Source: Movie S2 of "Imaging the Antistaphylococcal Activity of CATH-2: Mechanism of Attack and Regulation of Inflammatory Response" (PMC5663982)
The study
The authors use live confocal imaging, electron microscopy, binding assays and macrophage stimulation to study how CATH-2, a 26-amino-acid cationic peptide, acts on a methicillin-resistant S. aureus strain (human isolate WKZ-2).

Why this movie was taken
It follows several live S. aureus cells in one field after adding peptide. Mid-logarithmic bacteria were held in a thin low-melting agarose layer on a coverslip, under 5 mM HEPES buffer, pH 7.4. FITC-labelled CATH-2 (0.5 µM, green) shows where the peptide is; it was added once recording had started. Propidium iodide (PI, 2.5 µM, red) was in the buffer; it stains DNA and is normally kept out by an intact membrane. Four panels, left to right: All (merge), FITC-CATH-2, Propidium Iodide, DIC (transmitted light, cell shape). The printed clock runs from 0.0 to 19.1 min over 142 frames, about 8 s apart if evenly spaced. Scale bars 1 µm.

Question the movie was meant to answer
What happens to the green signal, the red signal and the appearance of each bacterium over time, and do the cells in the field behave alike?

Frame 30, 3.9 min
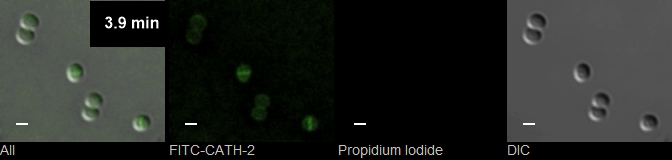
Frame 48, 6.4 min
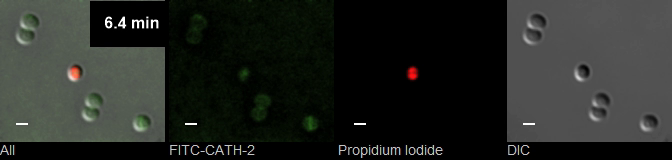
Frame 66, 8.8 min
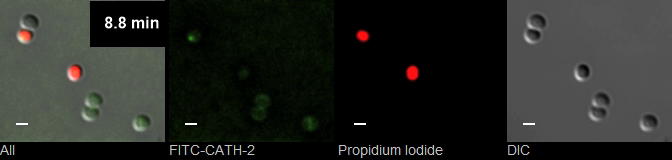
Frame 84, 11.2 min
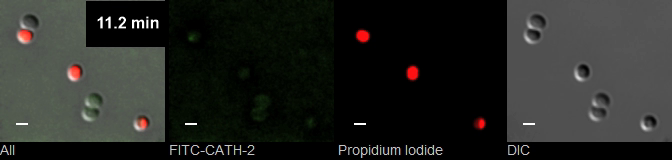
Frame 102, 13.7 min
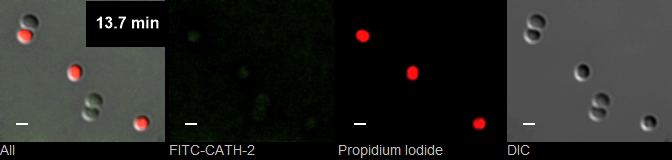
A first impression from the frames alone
An opened daughter appears to strip peptide from its sealed attached sister. Frames: both daughters carry a FITC rim at 7.6 min. By 8.1 min the lower one holds a bright focus and the sister's rim is nearly gone, while its DIC outline is unchanged and the distant lower pair keeps its signal. My earlier notes put the loss at about four fifths in roughly a minute. Established: quenching by propidium iodide (PI) needs dye near the peptide, and this sister has none; cationic peptides bind DNA, RNA and other anionic cell contents. Inference: newly exposed contents form a short-range sink, so bound peptide is reversible and moves from a living cell to a dying one. An alternative is that polyanions leaking from the opened cell coat the sister or compete for peptide on its surface.

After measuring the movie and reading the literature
A dying bacterium's attached twin loses bound peptide
In one of two joined pairs of Staphylococcus cells, when one cell is breached by a fluorescent antimicrobial peptide the peptide signal on its still-sealed twin fades by about four fifths in just over a minute, while cells farther away keep most of theirs; the second pair shows this only weakly and the cause is untested.

What is untested comes first: the cause. The movie has one sharp event in two attached pairs, no independent recording, and no manipulation.

Two joined S. aureus daughters sit at the upper left, both rimmed with green CATH-2. At frame 58 the lower one begins to flare; it shrinks in DIC at 58-59 and takes up PI from about 60. The upper sister has no PI, yet its green breaks downward at fitted frame 56.7 +/- 0.2 with a time constant of about 45 s, from 23.3 to 5.0 by frames 66-70. It ends 50% below its own linear trend; the worst of 152 placebo windows on sealed cells was 12% below, and distant cells were 4-11% below at that moment. Its DIC is steady at first, so defocus is unlikely. The observation stands, although the sister was already fading slowly and black clipping exaggerates the end.

Does it repeat? Movie S1 is cell D of this recording. In the second pair the upper cell also fades as the lower flares, but it was already dimming towards zero, and only 18-28% is unexplained by its trend. Count: 1 sharp, 1 weak, of 2.

What does it mean? The proposal that exposed contents draw peptide from the sister fits the timing, the short range and the rough balance of gain and loss. Several measurements go against it or limit it. Green just outside the sister did not fall as the sister emptied. The loss does not start at the contact face. The left half of septate cell D lost a third of its green in two frames before any visible opening, so fast loss may also be a cell's own change. Medium depletion alone is unlikely; exchange across the joined walls, leaked competitors, or a change in the sister such as depolarisation remain. 'Strips' goes beyond the evidence; 'loses, in step with' does not.

The sister was not saved: it shrank at frames 108-112 and took up faint PI, about 7 minutes later.

The paper describes septum binding, PI entry and shrinkage; Fig. 2 plots only cell D and Fig. 4 shows fixed cells. Affected E. coli as LL-37 sinks are established, through free peptide. Loss from a sealed attached sister was not found, but some relevant single-cell papers could not be reached. Deciding test: many pairs, a photostable pH-insensitive dye, a potential reporter in the sister, and killed neighbours or added polyanion.

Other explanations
1. The sister itself changes (for example loses membrane potential or is sublethally damaged), so its surface holds less peptide; about 30%. For: loss is uniform, does not reverse while outside green is steady, slow DIC drift at frames 62-70, later collapse at 108-112, and cell D's left half falls just before its own opening. Against: no PI and no DIC step at the time.
2. The cell's own decline coinciding by chance with the neighbour's opening; about 13%. For: sealed cells do fade, and D left fell 33% in two frames before opening. Against: onset matches within a frame and the deficit exceeds every placebo window. With one sharp pair it cannot be excluded.
3. Leaked polyanions coating the sister rather than a sink: inside the main family; lack of reloading fits it.
4. PI quenching in the sister, about 2%: no PI for about 7 min. Brief local pH change, about 2%: should dissipate, but the loss lasts.
5. Focus, drift, bleaching or scaling, about 3%: DIC is steady and other cells hold signal; only floor clipping matters.

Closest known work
Nearest opened: PMC6298785 (eLife 2018; passages). Dye-tagged LL-37 enters and is retained by growth-inhibited E. coli, and others survive because free peptide falls. Same: affected cells act as a peptide sink. Different: Gram-negative, LL-37, free peptide at population level; the passages read do not describe loss of already bound peptide from an attached sealed sister. What is left as new: that loss, sharply in one S. aureus pair.
PMC12467774 (review; passages): dead cells as electrostatic sinks; no such pair event in the section read.
PMC5021996 (same group, CATH-2 on E. coli; passages): binding, septum preference, PI entry; no neighbour effect in the passages.
Not opened, abstracts only: PMC5845577 and PMC6496159 (released phospholipids inactivate daptomycin); PMC6338858 (LL-37 stays bound in E. coli after rinsing).
The original Weisshaar-group single-cell LL-37 papers did not surface and were not read; a report there cannot be excluded.

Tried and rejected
Movie S1 as an independent repeat: rejected, same cell and recording.
Second pair as a full repeat: rejected. Its raw step is -60%, but linear extrapolation explains most of it (deficit 18-28%), and a breakpoint fit improves SSE only from 20.0 to 15.3, with its break at frame 119, before the opening.
Slope-change test: the upper sister's raw slope change (-1.15 per frame) lies inside the sealed-cell range (minimum -1.7), and only the normalised change and the step exceed the null.
Septate cell D as a third case: rejected, the left half falls at frames 75-76 before visible opening, and both halves change in DIC at 77.
Deepening dark halo around the opened pair: a halo predates opening and does not clearly deepen.
Loss beginning on the contact face: not seen.

